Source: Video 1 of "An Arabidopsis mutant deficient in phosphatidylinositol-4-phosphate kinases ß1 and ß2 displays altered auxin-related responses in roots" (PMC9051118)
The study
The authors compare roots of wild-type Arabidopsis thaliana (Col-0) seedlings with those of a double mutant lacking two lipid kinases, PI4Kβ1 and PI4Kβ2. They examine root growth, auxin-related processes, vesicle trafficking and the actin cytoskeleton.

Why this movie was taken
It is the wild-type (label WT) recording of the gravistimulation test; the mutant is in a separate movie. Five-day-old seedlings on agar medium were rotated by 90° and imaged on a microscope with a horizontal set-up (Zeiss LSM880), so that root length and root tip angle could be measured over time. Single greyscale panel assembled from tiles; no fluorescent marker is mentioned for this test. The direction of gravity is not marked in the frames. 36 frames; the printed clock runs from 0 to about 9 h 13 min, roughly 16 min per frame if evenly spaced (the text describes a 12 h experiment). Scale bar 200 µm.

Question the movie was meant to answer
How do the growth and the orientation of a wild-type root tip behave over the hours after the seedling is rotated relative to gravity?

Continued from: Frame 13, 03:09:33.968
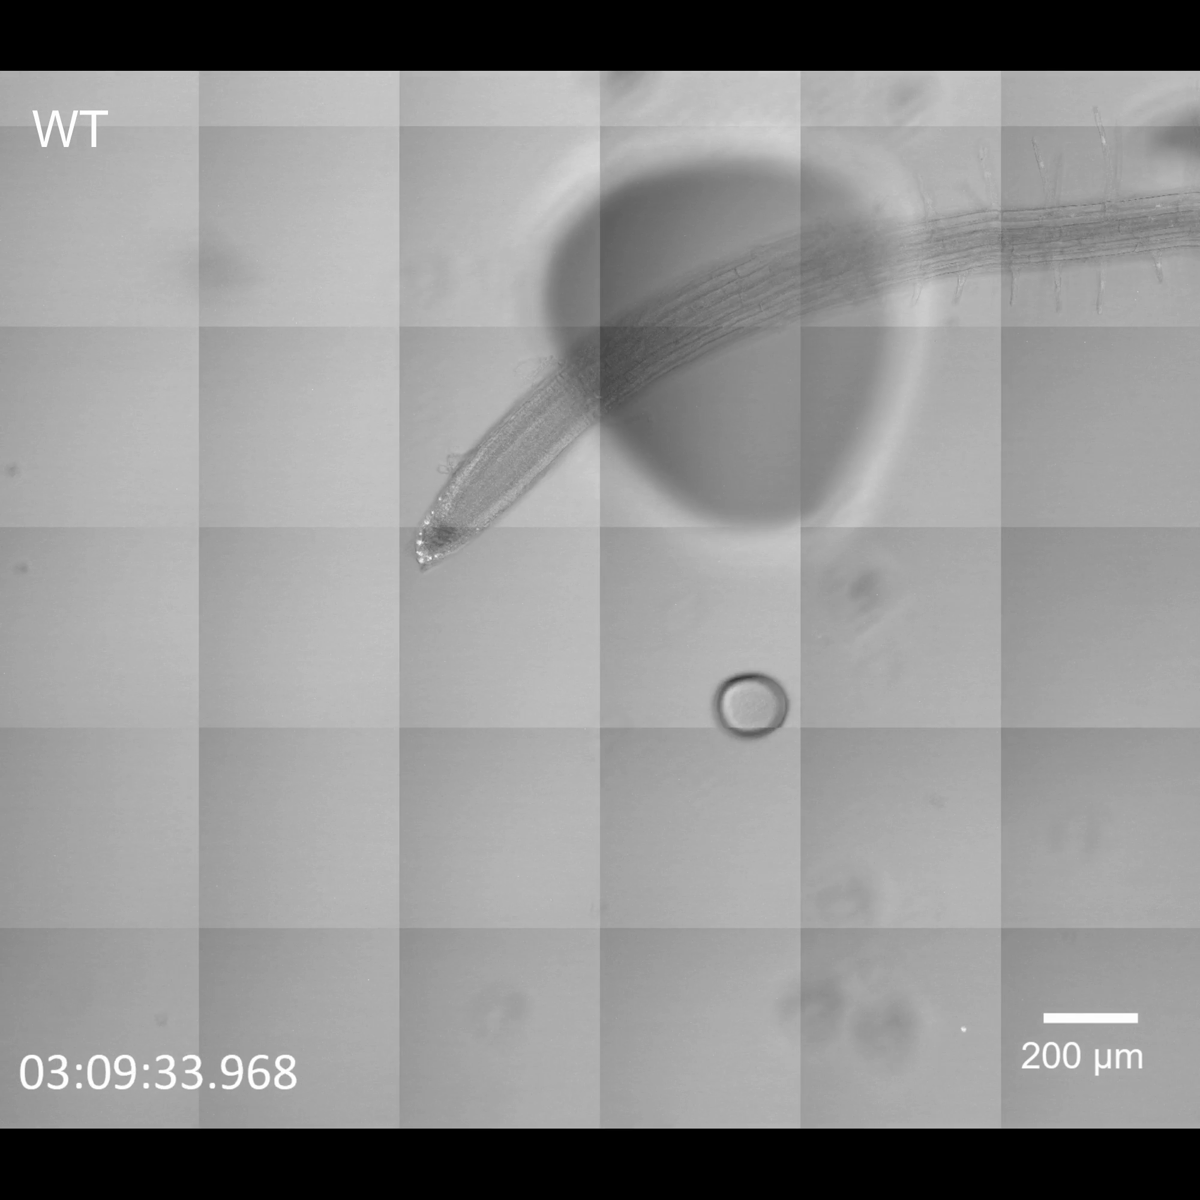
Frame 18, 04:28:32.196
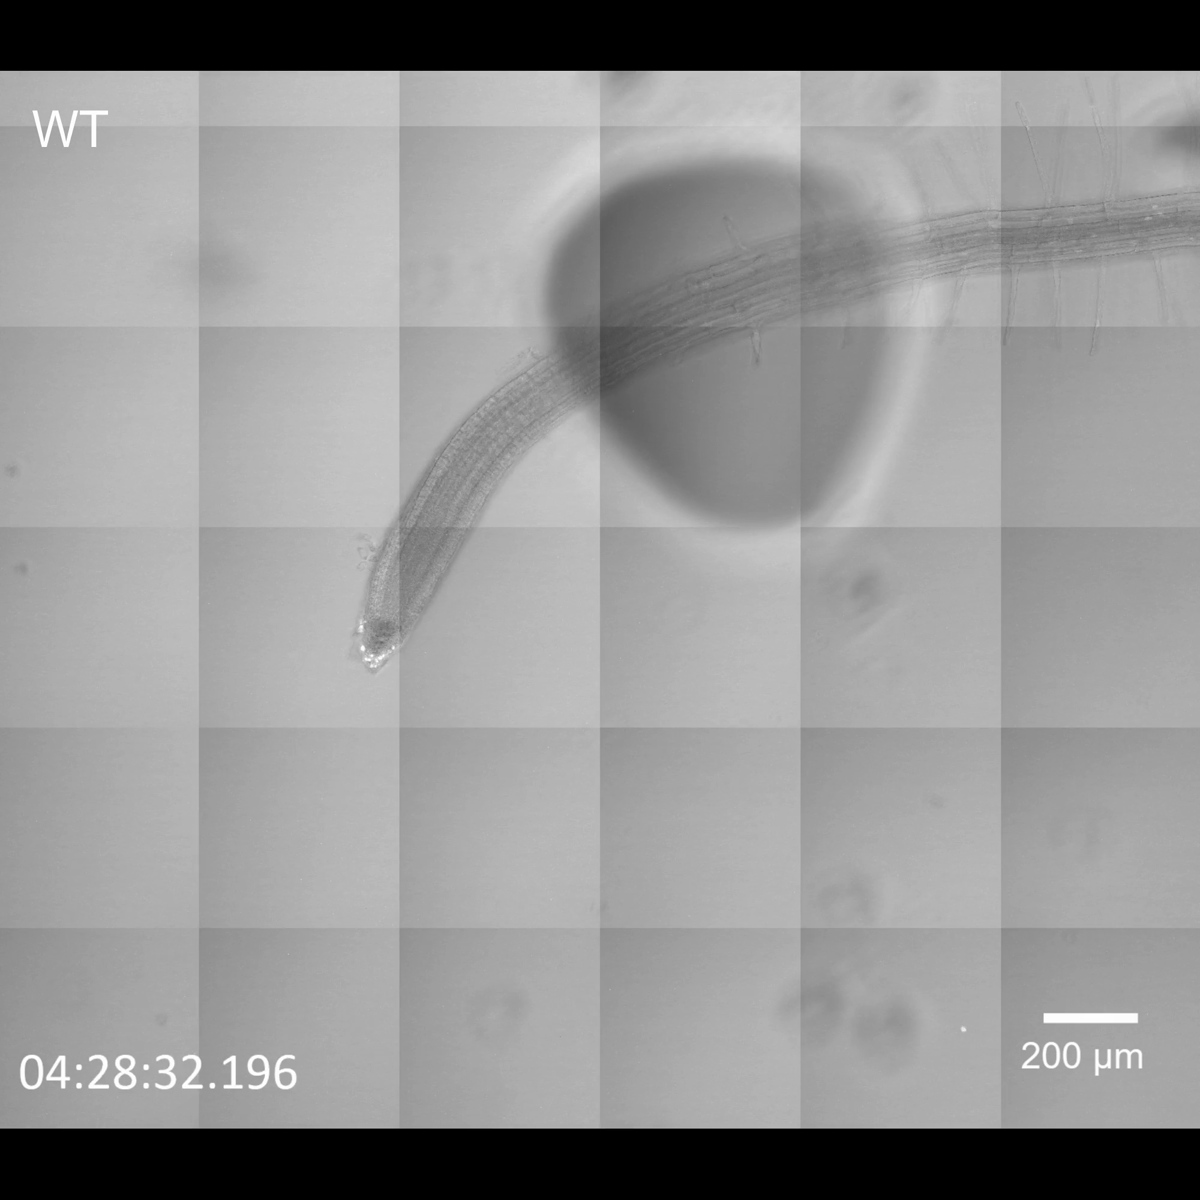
The root steers strongly again while growth continues. The apex advances about 250 µm in 79 min, close to 3.2 µm/min in even steps, and the terminal part swings about 18°, to roughly 65° below horizontal. The turn builds from about 3° per 16 min at the start of the interval to nearly 5° in the middle, so the root never held its course: the earlier slow phase was a lull and not the end of the response. The outer, upper flank near the apex must again be elongating clearly faster than the lower one.

The tip was still well short of vertical, so statoliths may have kept signalling and renewed an auxin difference. In other Arabidopsis roots bending also goes on after the gradient has disappeared, by an unexplained mechanism (PMC7601833), and either would fit.

The new bend lies in younger tissue just behind the meristem. The older arc meanwhile opens: growing tissue at its base moves about 50 µm toward the convex side, mostly in the first hour, while the mature root behind it stays still. Bending near the apex and straightening behind it therefore run together. Farther back, epidermal cells have put out hairs on both flanks in a stretch that showed none before, and one grows to roughly 70 µm within the interval. The lateral cap flap is breaking into loose cells.

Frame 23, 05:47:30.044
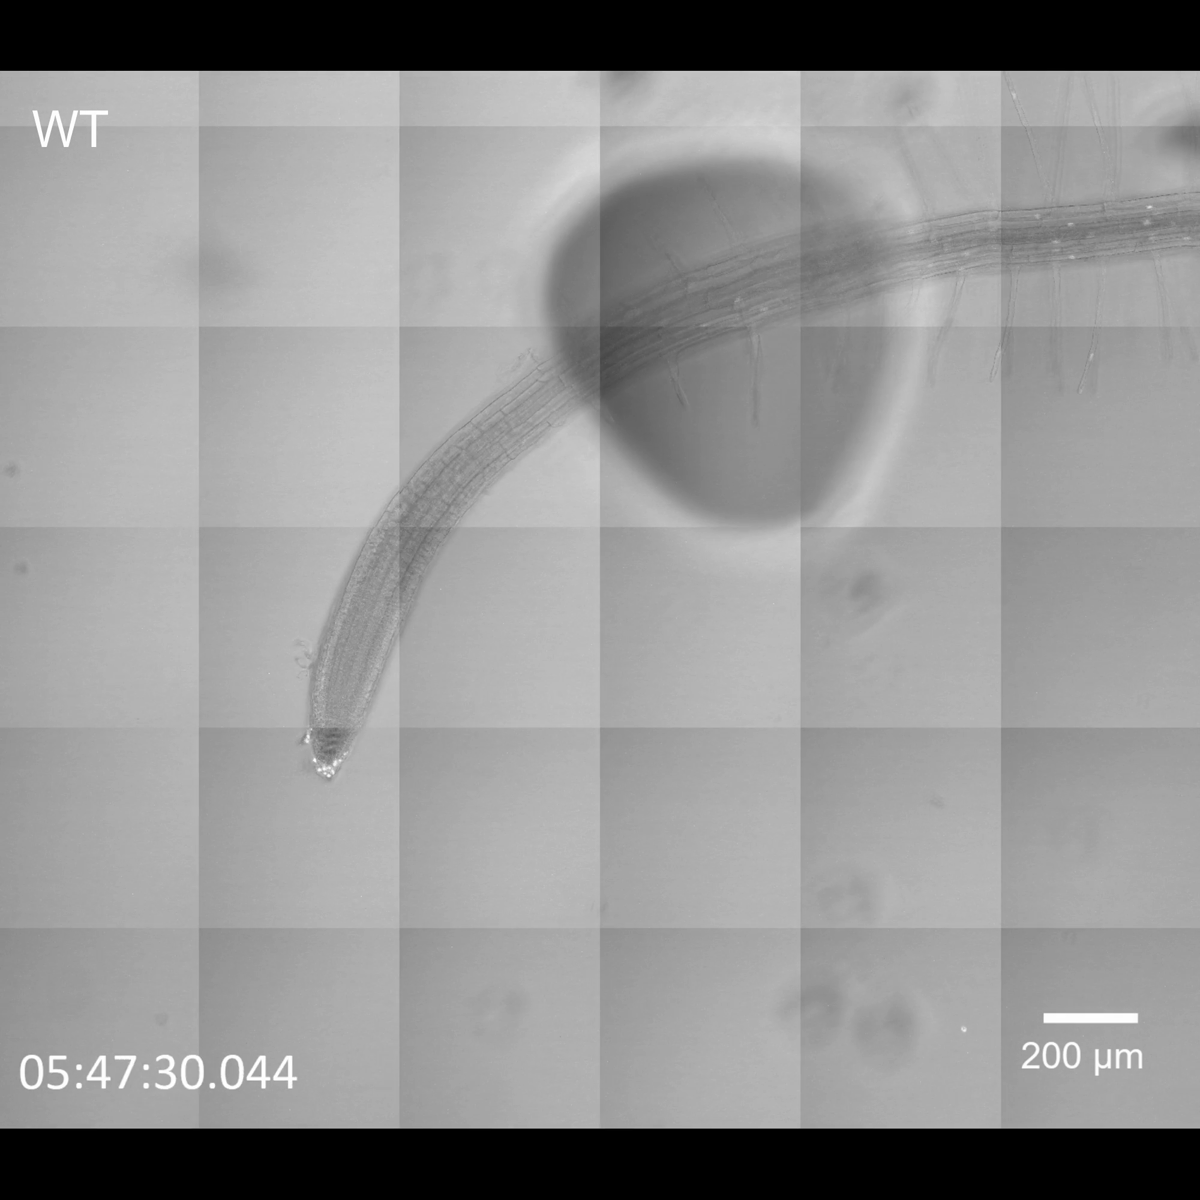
The root is nearing vertical and steering more gently, while growth stays steady. The terminal part turns about 8° more, to roughly 75° below horizontal, mostly in the first half, and the turn dwindles to under 1° in the last 16 min. The apex advances about 255 µm in 79 min, 3.2 µm/min.

Two clumps of clinging cells serve as natural marks. One stays about 265 µm from the apex, while the other stays put farther back; the gap between them widens by some 230 µm. Nearly all the lengthening therefore occurs between them, in the elongation zone, with little in the most apical tissue.

The arc in that zone keeps flattening, so the apex travels at about 60°, increasingly shallower than its own axis. Lower-flank cells there are probably catching up in length before they mature, which would iron out part of the bend made earlier.

Dark transverse bands now resolve in the cap, supporting the columella identification, though focus matters. Behind it, an epidermal cell puts out a new hair, reaching about 100 µm.

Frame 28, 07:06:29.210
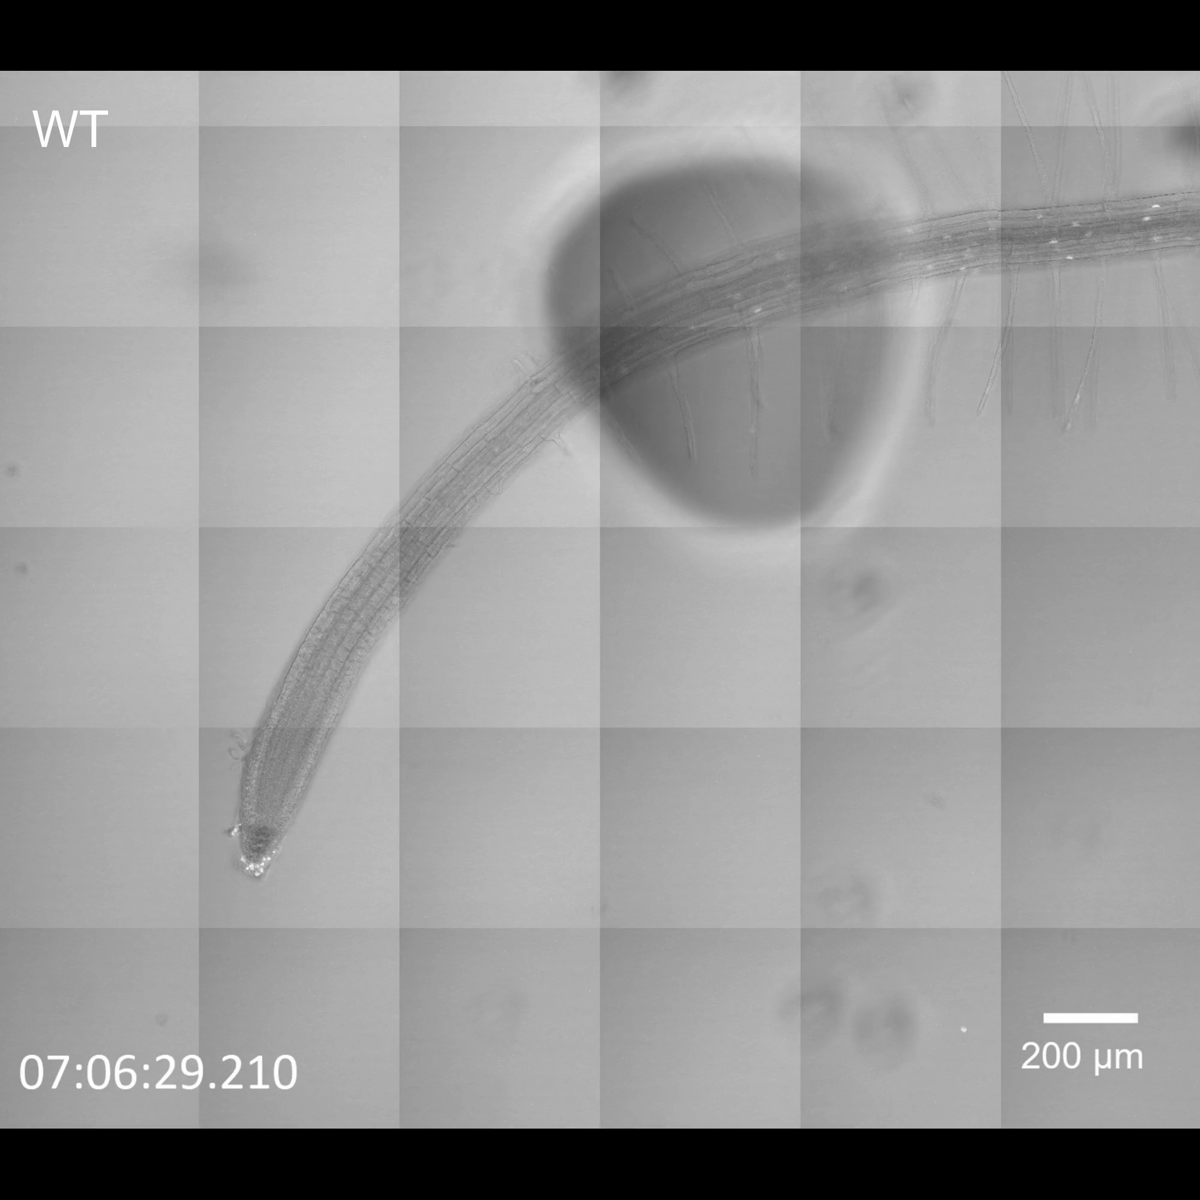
The root's steering has reversed slightly while growth goes on unchanged. Instead of closing on vertical, the terminal part tilts back by about 4°, to roughly 70° below horizontal, a drift of about 1° every 16 min in the same sense at each step. The apex advances roughly 255 µm in 79 min, about 3.2 µm/min in even steps.

The apex travels at only 50–55°, clearly shallower than its own axis. The arc behind the meristem is opening out, carrying the tip sideways and turning it back, so lower-flank cells there must be lengthening faster than upper-flank ones. Any remaining downward steering nearer the apex is being outweighed by this straightening. A weakened or reversed auxin difference is one explanation. Active straightening is another: in maize roots it is inhibited by disrupting actin (PMC7010715), and Arabidopsis roots lacking two myosins XI bend more strongly to gravity (PMC11706685), but nothing here tests that.

The two clinging cell clumps separate by another 215 µm or so, so lengthening remains concentrated in the elongation zone. Behind it, two root hairs extend by 100–125 µm, about 1.5 µm/min, and a lower-flank epidermal cell puts out a new one.

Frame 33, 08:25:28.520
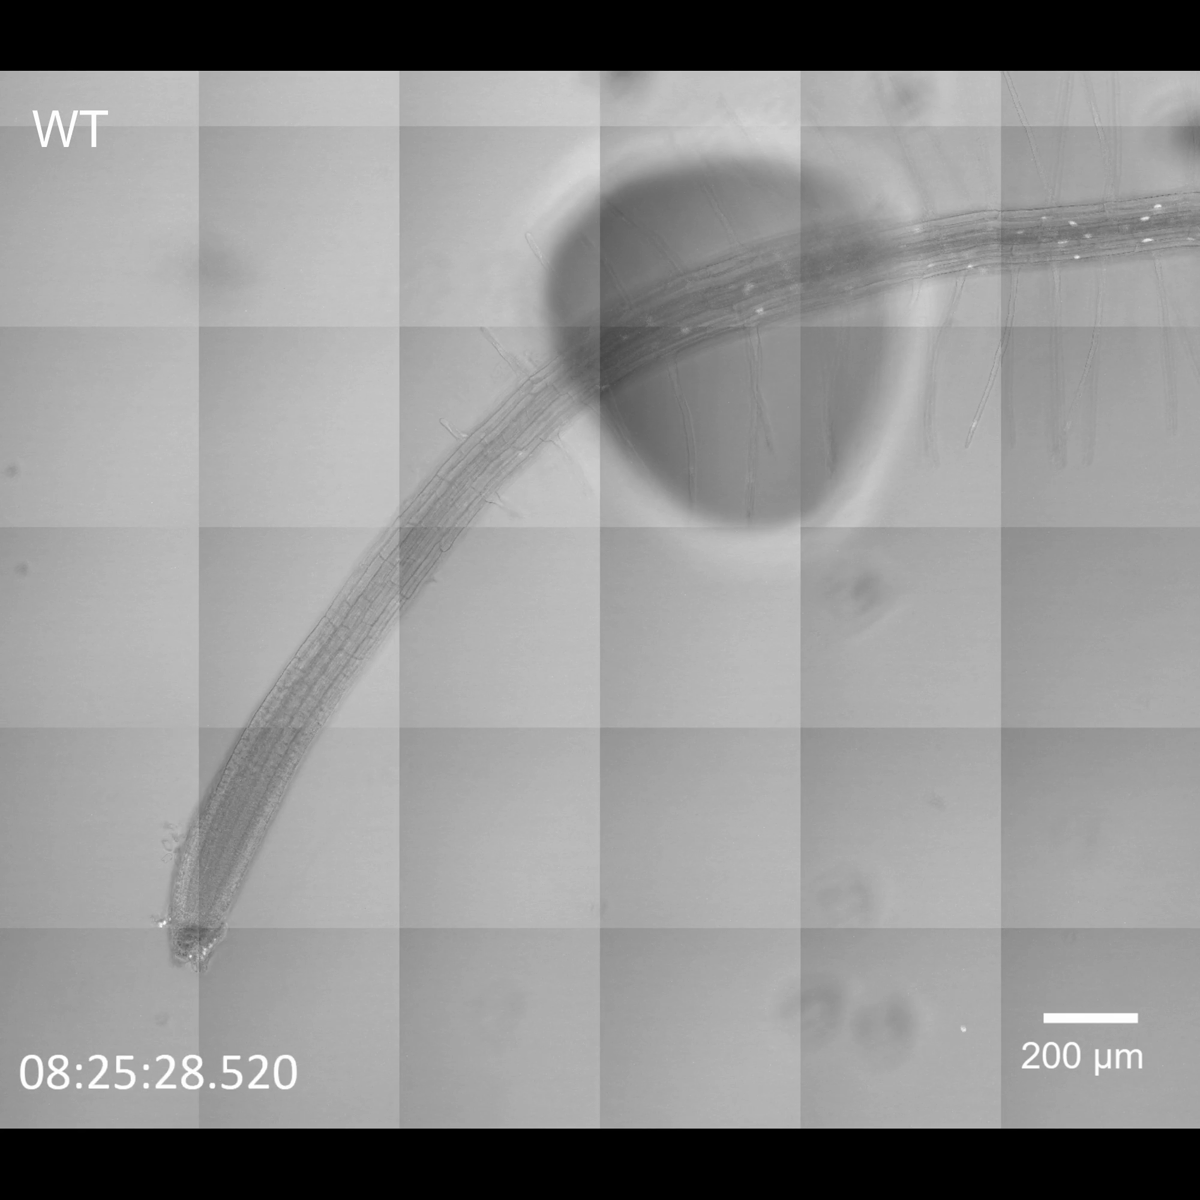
The root keeps growing while its bend is ironed out, and its cap sheds a layer. A bright cell clinging to the lateral cap advances about 250 µm in 79 min, 3.2 µm/min in even steps, along a path only 50–55° below horizontal. The meristem tilts back by roughly another 4°, to 65–70° below horizontal, while the tissue behind it has become nearly straight. Lower-flank cells of the elongation zone must therefore still be outgrowing upper-flank ones slightly, perhaps because auxin there has evened out or briefly reversed, or through active straightening. A mild push from the medium could do the same.

Between 8 h 10 and 8 h 25 the outermost cap layer splits away from the apex. The grain-bearing sheet, which had covered the tip, now stands off along the lower flank, with loose remnants at the tip, and the dark columella lies close behind the exposed end. From other work, the Arabidopsis cap first releases its outer layer when seedlings are about five days old (PMC7154840), the age used here, so this is probably programmed shedding; friction could have helped.

Two clumps on the cap and meristem keep nearly the same spacing, so the most apical tissue contributes little length.

Behind, epidermal cells on both flanks put out new hairs, about 50–70 µm long, while an older hair reaches some 130 µm from a fixed base: differentiation keeps pace with the tip.

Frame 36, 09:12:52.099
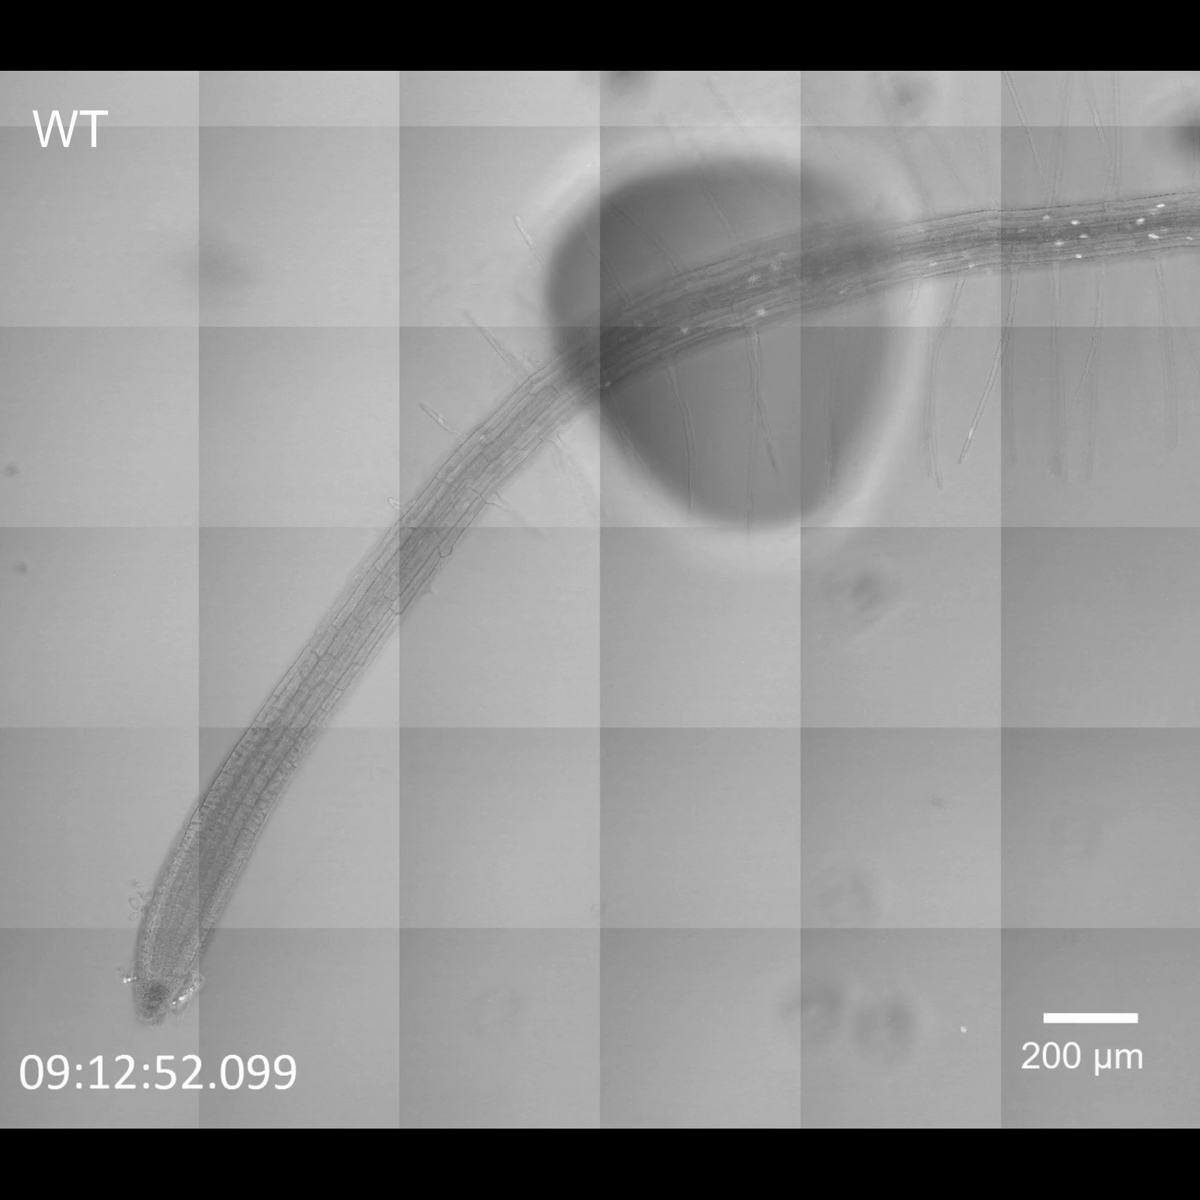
The root ends the recording still growing, without turning closer to vertical. A cell clinging to the lateral cap moves about 140 µm in 47 min, 3.0 µm/min in even steps, along a path 55–60° below horizontal. The meristem's angle no longer changes measurably and stays at 65–70°, so the backward tilt has ended; slight unbending behind it may continue, but the gap between path and axis is narrowing.

The detached cap sheet carrying the bright grains swings farther out on the lower flank within the first 16 min and stays attached beside the tip, leaving a smooth, rounded apex over the dark putative columella. A new outer cap surface therefore lies ready beneath the shed layer, and the grains belong to peripheral cap cells rather than to the columella itself.

Epidermal cells lengthen several hairs by 40–60 µm, about 1.1 µm/min, and a new hair emerges nearer the tip.

Over nine hours, steering waxed and waned while elongation held near 3–3.5 µm/min. If gravity points down, the root ends 20–25° short of vertical after having come somewhat closer, perhaps because its auxin difference became too weak against straightening of the organ; neither auxin nor vesicle traffic was seen.

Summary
The root tip probably senses gravity in its cap and steers in the elongation zone behind, where a growth difference between flanks redirects an apex driven by cell expansion. From other work, sedimenting amyloplasts, PIN carriers and higher lower-flank auxin set that difference; none was visible here. At clock zero the tip lay 10–15° below horizontal. It bent within the first 16 min and reached 35–40° by 1 h 35 and about 45° by 2 h 22. The turn then slowed to 4–5° in 47 min, without stopping, strengthened again to reach about 65° by 4 h 28, and faded as the tip reached about 75° at 5 h 47. From there the tip tilted back by about 8° over some 2 h 40 and stayed at 65–70° to the end at 9 h 13. The apex kept advancing, at 4–5 µm/min in the first 47 min, including the swing, then at about 3.5 and finally 3.0 µm/min. Clinging cell clumps showed that most lengthening occurred behind the meristem. From about 2 h 20 the arc in the growing tissue opened toward its convex side. Farther back, epidermal cells successively put out root hairs, and between 8 h 10 and 8 h 25 the cap split off its outer layer.

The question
The wild-type root keeps growing while it reorients: it turns about 60° toward the presumed gravity direction within six hours, then gives back about 8°, at a rate that declines only slightly, from about 3.5 to 3.0 µm/min after the first hour. The turning is uneven, with a fast first phase, a lull, a second fast phase and a small reversal, and it ends 20–25° short of vertical. The movie answers the question partly. Growth and orientation are clear for this root (0, 1 h 35, 3 h 10, 5 h 47 and 9 h 13), and the lull needs the intermediate frames. But gravity is unmarked (the mutant recording, with the same clock, bends to the same side, which supports it), the time since rotation is unknown, there is only one root, and recording stops before any final angle is proven. This movie cannot show auxin or trafficking.

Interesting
Steering slowed at about 45–50° below horizontal and then strengthened again without a change in growth. In other Arabidopsis roots the auxin gradient disappears at about 50° from vertical and the rest of the bend proceeds without it by an unexplained mechanism (PMC7601833); the lull may mark that handover, or the gradient may have re-formed, or contact with the medium may have intervened. I am confident of the lull, not its cause. An auxin reporter imaged across many roots, with contact varied, would test this.

The arc behind the meristem straightened while the tip was still bending, and after 5 h 47 it turned the tip back. Lower-flank cells may catch up before maturing, or the root may straighten actively; in maize roots such straightening is inhibited when actin is disrupted (PMC7010715). A push from the medium is possible. I am fairly sure of the unbending, unsure why. Tracking cell lengths on both flanks, with and without actin–myosin disruption, would separate these.

A cap layer carrying bright grains split off between 8 h 10 and 8 h 25 and then swung outward, uncovering a rounded apex. The Arabidopsis cap first releases a layer at about five days (PMC7154840), the age of these seedlings, so this is probably programmed shedding, but friction could tear it off. I am fairly sure of the peeling, unsure what the grains are. Cell-death and starch markers, and cap-separation mutants, would help.

